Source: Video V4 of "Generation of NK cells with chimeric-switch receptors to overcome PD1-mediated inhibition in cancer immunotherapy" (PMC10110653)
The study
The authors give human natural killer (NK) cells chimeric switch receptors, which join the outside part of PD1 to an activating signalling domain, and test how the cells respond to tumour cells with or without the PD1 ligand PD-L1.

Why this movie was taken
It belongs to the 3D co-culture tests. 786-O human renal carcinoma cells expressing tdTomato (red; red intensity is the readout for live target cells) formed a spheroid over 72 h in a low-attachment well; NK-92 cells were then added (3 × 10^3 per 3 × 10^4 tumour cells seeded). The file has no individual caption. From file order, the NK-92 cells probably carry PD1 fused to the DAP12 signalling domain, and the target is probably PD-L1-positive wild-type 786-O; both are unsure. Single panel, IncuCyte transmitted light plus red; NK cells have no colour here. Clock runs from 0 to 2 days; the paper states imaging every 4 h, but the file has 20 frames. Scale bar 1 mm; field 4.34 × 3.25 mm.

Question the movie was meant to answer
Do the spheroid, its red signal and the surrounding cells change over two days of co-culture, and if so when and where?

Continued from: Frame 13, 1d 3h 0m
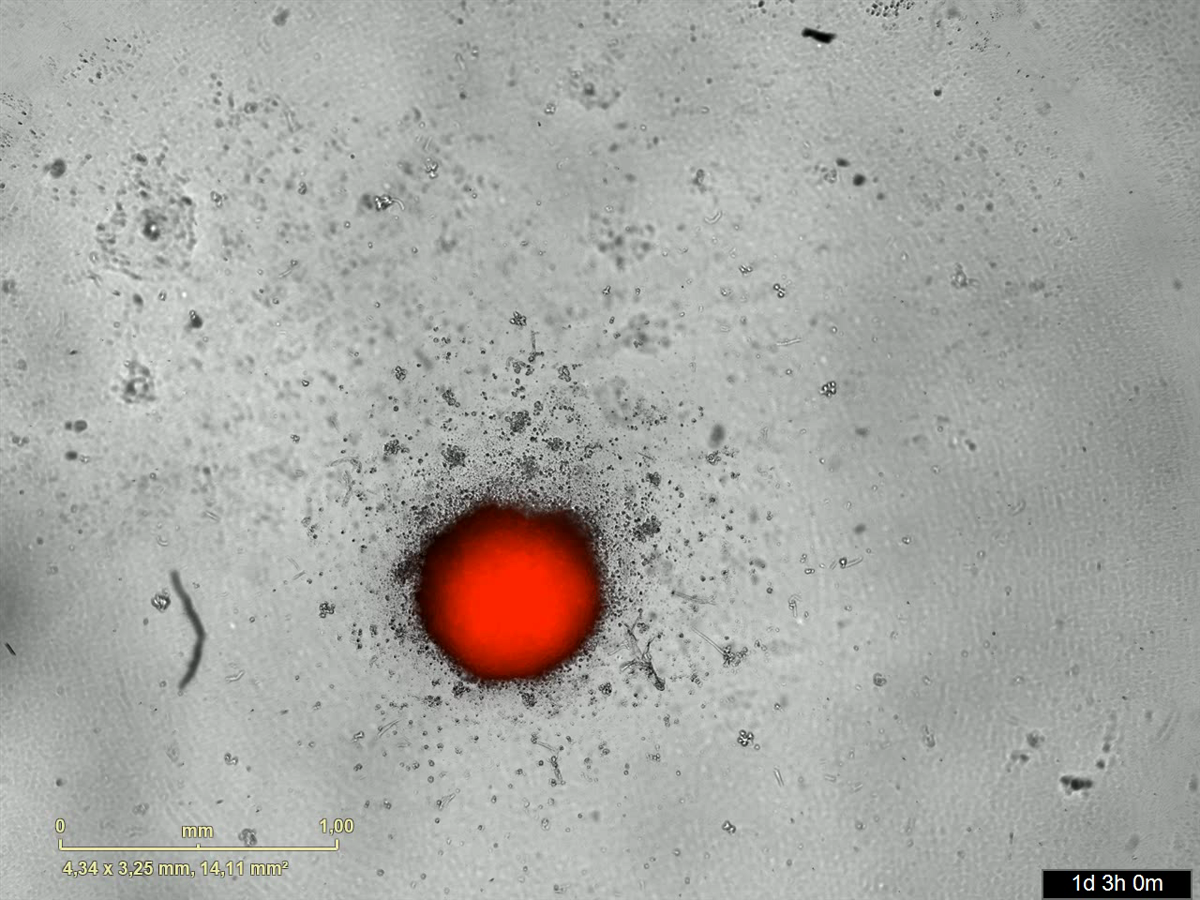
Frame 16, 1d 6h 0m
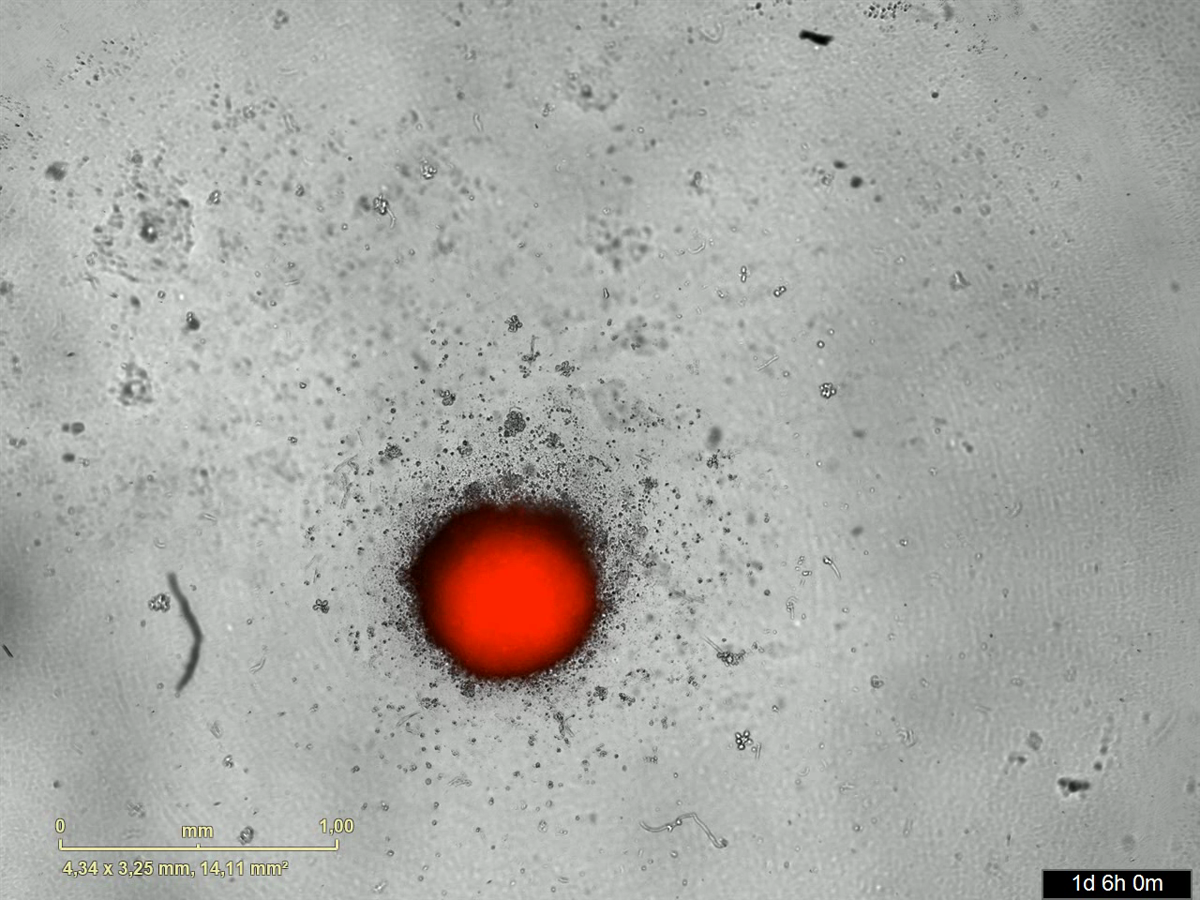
The tumour's upper shell keeps losing visible tdTomato, and the loss has spread beyond the notch. By 30 h a deep, blurred dim band covers the upper edge and both shoulders, about 0.15 mm thick at its deepest, leaving the bright zone lopsided, toward the opposite flank. The outer diameter of the dark mass barely changes, so either leaky, dying cells and debris stay attached where tumour cells were, or layered NK-92 cells block light from living ones; both probably contribute. The small notch has softened into a nearly flat, ragged edge, which favours an overlying clump or a slight roll over a lasting bite, although dimming on both sides could also hide it.

NK-rich clusters appear to keep reaching this side. Two in the upper halo moved inward over these hours and now sit almost against the rim, while another farther out became more compact. Inert fibres also shift between hours, so passive transport may still deliver cells. The still-bright core gives no sign of deep killing, though saturation could mask early loss.

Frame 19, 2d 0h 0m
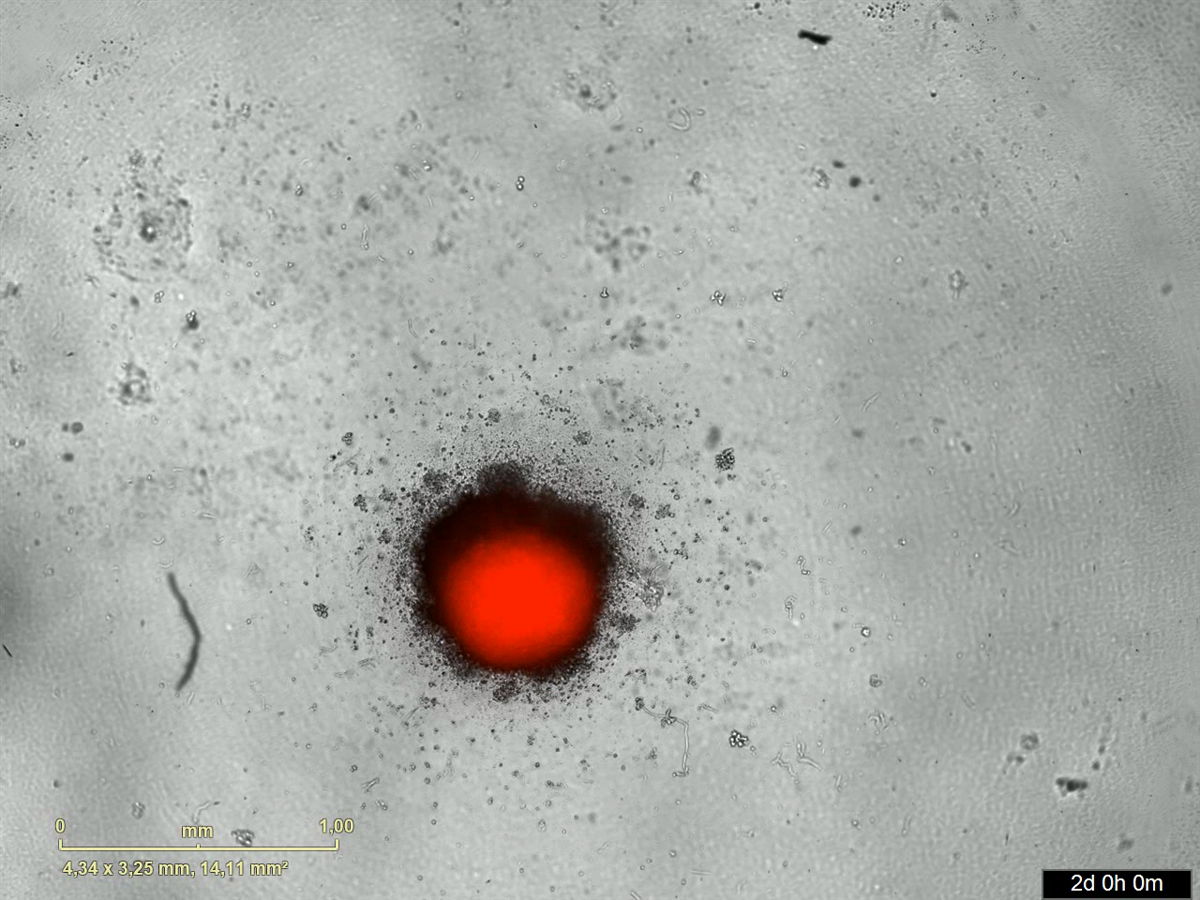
The tumour goes on losing bright tdTomato on the NK-rich side, but more slowly than before, while the dark shell around it thickens outward. Displayed tdTomato falls about 10% over these 18 hours, less than half the hourly loss of 24-30 h. By 48 h the bright zone measures about 0.53 by 0.47 mm, displaced away from the NK-rich side, with roughly 0.2 mm of dim material on that side against less than 0.1 mm opposite. Killing probably still works inward from there.

The whole dark mass widens from about 0.72 to 0.77 mm, most between 42 and 48 h. Leaky, loosening tumour cells and added NK cells probably form a shell that stays attached, so the tumour is not simply eroding away. The deeper look of the dim zone therefore owes much to added material, not to a burst of tumour loss. The shell still carries weak tdTomato, so some living cells may lie behind light-blocking layers.

The largest NK-rich cluster supports continued delivery. It grew through 42 h, by merging or division, then apparently joined the upper edge as a mound by 48 h, which accounts for part of the widening. Killing looks incomplete, and this movie alone cannot separate PD1-DAP12 signalling from natural NK-92 cytotoxicity.

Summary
NK-92 cells kill by contact, so they must first reach the dense 786-O spheroid. They began scattered singly at 0 h, gathered toward the well bottom by 1 h, and formed compact, self-adhering balls by 2-4 h. Passive settling explains this gathering better than chemotaxis; in three companion movies cells also gather off-centre, on different sides of the spheroid. A merged ball touched the tumour's upper flank at 5 h and spread there as a cap by 6 h, suggesting adhesion to tumour cells. The spheroid's edge was granular by 12 h, and a halo of cells and fine particles surrounded it by 24 h.

Displayed tdTomato held through 6 h, fell about 5% by 12 h, then fastest between 12 and 24 h (about 18%), and kept falling more slowly to 48 h, ending about a third below its start. The bright zone shrank from about 0.63 to 0.5 mm, displaced away from the NK-rich side, while the dark mass including its attached shell widened from about 0.68 to 0.77 mm. Perforin-granzyme killing, with tdTomato leaking from dying outer cells, is the likely process. Light-blocking by NK cells and some compaction probably add to the dimming.

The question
Yes, all three change. The surrounding cells change first, clustering within 1-2 h and contacting the tumour at 5 h. The spheroid edge roughens by 12 h. Bright tdTomato recedes fastest from 12 to 24 h and steadily but more slowly afterwards, mainly on the upper side and flanks. The dark mass does not shrink; its shell thickens, most between 42 and 48 h.

The movie answers when and where clearly (2, 12, 24 and 48 h frames), but shows killing only partly: a saturated core, overlying cells and the lack of a death marker leave the number of dead cells unknown. Most of the core remains bright at 48 h. Of the companion movies, two lose only 11-15% of displayed tdTomato by 48 h, and one loses about 42%. Much of the fall before 24 h is shared by all four; continued loss after 24 h separates the stronger pair. Because the conditions of these files are uncertain, the comparison cannot credit PD1-DAP12.

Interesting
1. NK-92 cells clustered before attacking. Clusters could delay contact, yet deliver many effectors to one site. The clustering is clear, but its effect on killing is a guess. Labelled NK cells, dispersed or pre-clustered, or an LFA-1 block could test it; because that block also impairs synapses, dispersal is the cleaner test.

2. The bright zone receded mainly from the NK-rich side, after a lag of several hours, and the loss then slowed. Local killing could slow as NK cells tire or as dead layers separate them from living targets; early compaction could also make the first fall look steeper. The asymmetry and timing are clear; the cause is less sure, since shading could mimic killing. Halos also form in the two weakly dimmed companions, so a halo alone does not produce a deep dim shell. A caspase-3/7 or membrane-integrity dye, labelled NK cells and confocal or light-sheet sections would separate death, infiltration and shading.

3. The dim shell stayed attached and grew outward, so outer size hid loss of bright tumour. Dead cells may be held by matrix or adhesion, perhaps shielding the core. That retention is likely; shielding is speculative. Sectioning for viability and NK markers, or gently dissociating the shell before adding fresh NK cells, could test it.

